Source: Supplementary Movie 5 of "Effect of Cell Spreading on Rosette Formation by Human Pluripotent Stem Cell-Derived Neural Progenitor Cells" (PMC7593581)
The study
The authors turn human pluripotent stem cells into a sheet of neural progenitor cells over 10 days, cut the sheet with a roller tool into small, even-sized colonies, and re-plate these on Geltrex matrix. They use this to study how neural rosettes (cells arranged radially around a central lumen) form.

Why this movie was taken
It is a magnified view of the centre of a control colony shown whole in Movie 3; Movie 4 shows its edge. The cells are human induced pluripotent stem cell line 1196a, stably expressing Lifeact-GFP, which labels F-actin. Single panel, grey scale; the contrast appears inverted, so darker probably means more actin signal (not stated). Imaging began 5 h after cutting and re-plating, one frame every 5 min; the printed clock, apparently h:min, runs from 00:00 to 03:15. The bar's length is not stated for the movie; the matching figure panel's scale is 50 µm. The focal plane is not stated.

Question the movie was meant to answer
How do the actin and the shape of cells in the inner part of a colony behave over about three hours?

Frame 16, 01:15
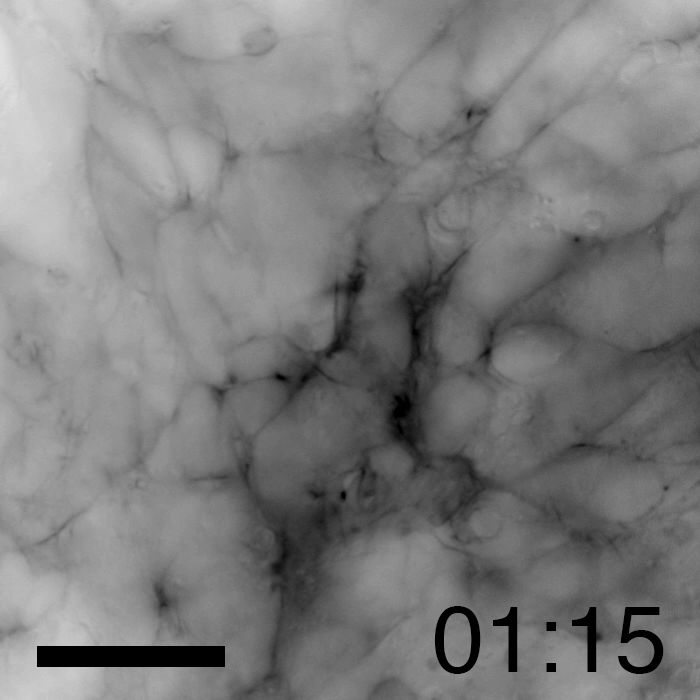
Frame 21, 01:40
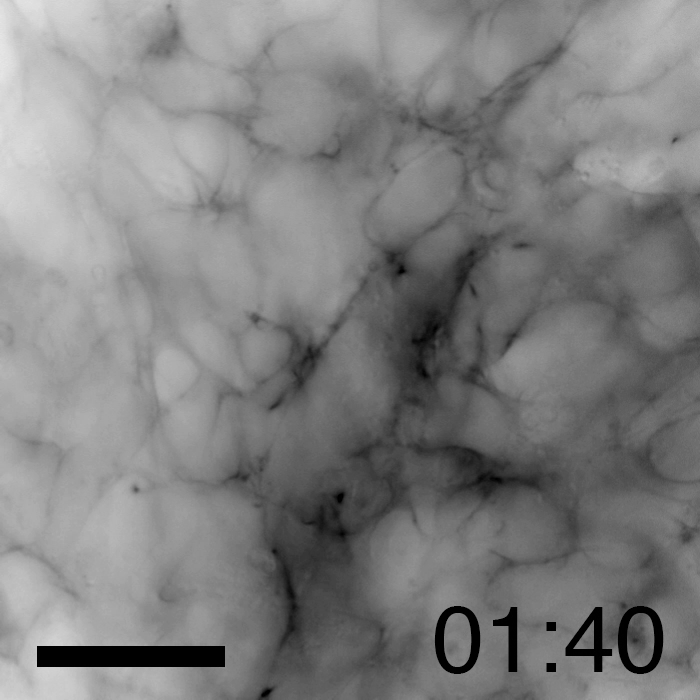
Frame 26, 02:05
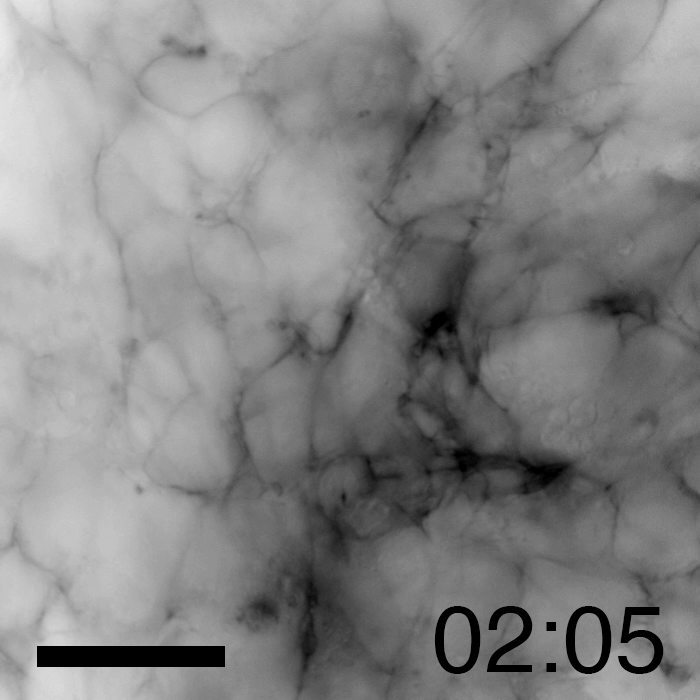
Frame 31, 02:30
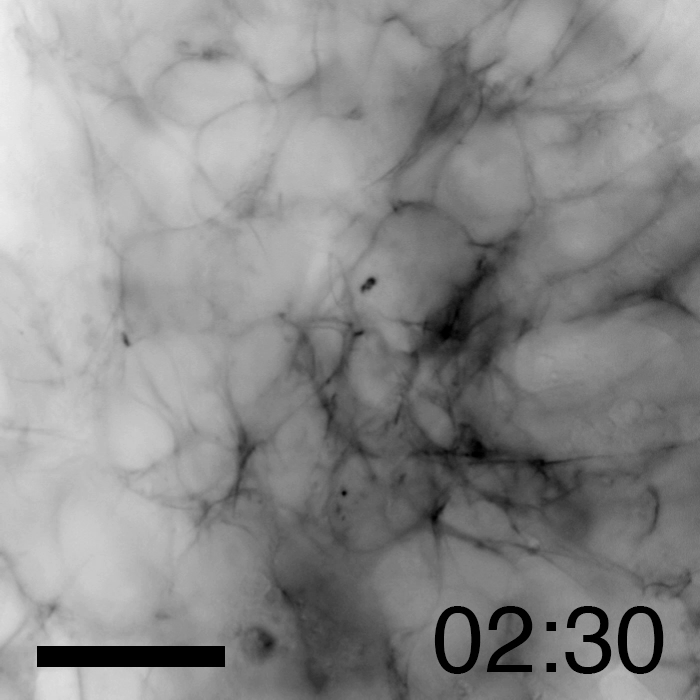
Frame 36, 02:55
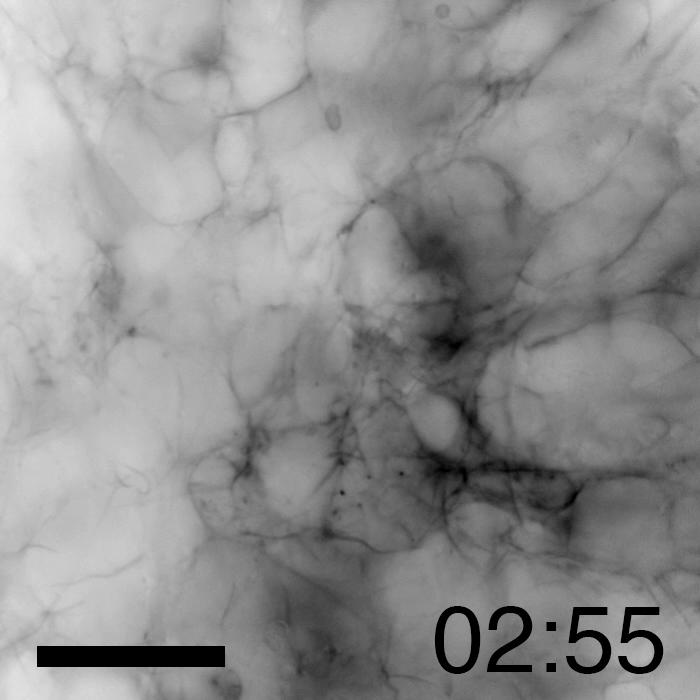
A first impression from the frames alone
Actin gathers and disperses repeatedly at one contact region with no lasting shape gain. Dense states at 01:00-01:20, 01:50-02:05, 02:20, 02:45 and 03:00-03:05 alternate with frayed or diffuse states, and adjacent cell outlines sometimes change at the same time. In other epithelia actomyosin pulses without a stabilising step relax again; here that is inference. Cells about to make rosettes might pass through such an unratcheted state. Rhythm is not established, because the peaks are only a few frames apart and the node moves.

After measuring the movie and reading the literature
Shifting actin patches, not pulses at one contact
In the middle of one human neural colony a dense patch of actin breaks up once at its original cell contact and another builds nearby, so the apparent repeated gathering is best read as irregular rearrangement rather than pulsing at one place.

What could not be tested comes first. A pulse claim needs apical area, myosin, depth and faster frames, plus ROCK inhibition with the actin reporter. None exists in these files, and there is no independent colony at this magnification.

Lifeact-GFP marks filamentous actin in a human neural progenitor colony 5-8 h after re-plating. The reader saw actin at one contact region gather and disperse repeatedly. The dense states are there: a tracked dark spot peaks at frames 14, 17, 25, 29, 34 and 37, with a frayed state around 19-22. Field drift is small, sharpness changes smoothly and no frames are duplicated. The six peaks fall to three with a narrower background estimate.

They are not repeats at one contact. Following tissue motion from the original contact (round-trip error 1.9 pixels), its density falls to a quarter of the early level and never exceeds 41% of it after frame 26 (1 of 1 site). A point above it rises instead. The darkest spot ends about 23 um away, with 8-11 um hops. I read this as one break-up and one hand-over, then a persistent, wandering node.

Is it special? The evidence is mixed. Half the control spots (11 of 22) also fade to below half. Relative to its density, the node varies less than most spots (10 of 12 are equal or higher). Yet its absolute swings and peak number are exceeded or matched by only 1 of 12. A correlated-noise model gives 3-6 peaks, and no rhythm stands out (p=0.35). Tracks in Movies 3 and 4 fluctuate similarly, but are the same colony.

"No lasting shape gain" is weakly contradicted: node density trends up, and one adjacent cell appears to more than double in area between frames 15 and 20-22 and still looks large later, although later automatic outlines shrink and were judged faulty. Without depth, expansion, rising into focus and basal spreading look alike. Local darkness correlates with fine contrast (r=0.57), so focus may contribute.

The paper prints frames 11-15 in Figure 4Bii but discusses only absent protrusions and basal spreading; no passage on pulsing was found. The nearest work, in mouse epiblast, measured balanced fluctuations before pulsed constriction at the same sampling interval.

Two compact wedges, at frames 29 and 34, may be contractile. That is all that remains of the pulse idea. Irregular remodelling in a spreading colony is the likelier account, and interest is low.

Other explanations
1) Unratcheted actomyosin pulses. Tests needed: apical area with ZO-1, myosin, faster z-stacks, ROCK inhibition; none can be run on these files (the ROCK-inhibitor movie is PODXL, not actin). For: compaction at 29 and 34, then loosening; high absolute variance. Against: original contact does not repeat, no rhythm, net density gain; 5-min frames would alias pulses of about 85 s as in fly. 0.10.
2) Depth or focus alone. Test needed: z-stack; not available. For: overlapping outlines at several depths, r=0.57. Against: smooth global sharpness, form changes. 0.12 as sole cause, likely contributor.
3) Progressive rosette-focus formation. For: upward trend, right time window. Against: no radial ring or lumen seen by frame 39; no apical marker. 0.06.

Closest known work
PMC10171865 (opened at passages): nearest. Mouse epiblast at 5-min sampling: balanced expansion and contraction of apical area first, then pulsed ratchet-like constriction with asynchronous junction shrinkage. Same: fluctuation without net gain before constriction. Differs: area and junctions measured with ZO-1 and myosin reporters, 41 cells.
PMC4445457 (opened at passages): fly pulses classed unconstricting, unratcheted, ratcheted; area and myosin measured.
PMC7593581 (opened): source; same cells, no contact dynamics.
PMC4608579, PMC10733383, PMC10570144: abstracts only; nuclear movement in rosettes, and uneven constriction in neuroepithelium.
Left as new: only the cell type, for an event not shown to be a pulse.

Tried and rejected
My first wording, that the node is no more variable than its neighbours, is withdrawn: true for relative variation (10 of 12 controls equal or higher), false for absolute variation and fixed-threshold peak number (1 of 12 each). Six peaks is not robust to background scale (3 at 30 px). Watershed area after frame 22 not relied on. Node-window minimum pixel is 0 in all frames, so saturation cannot be judged from it. Wider search radius hops to another structure. Local-max trackers switch structures; some flow tracks fail the round-trip check (up to 89 px), the original site's does not (1.9 px).

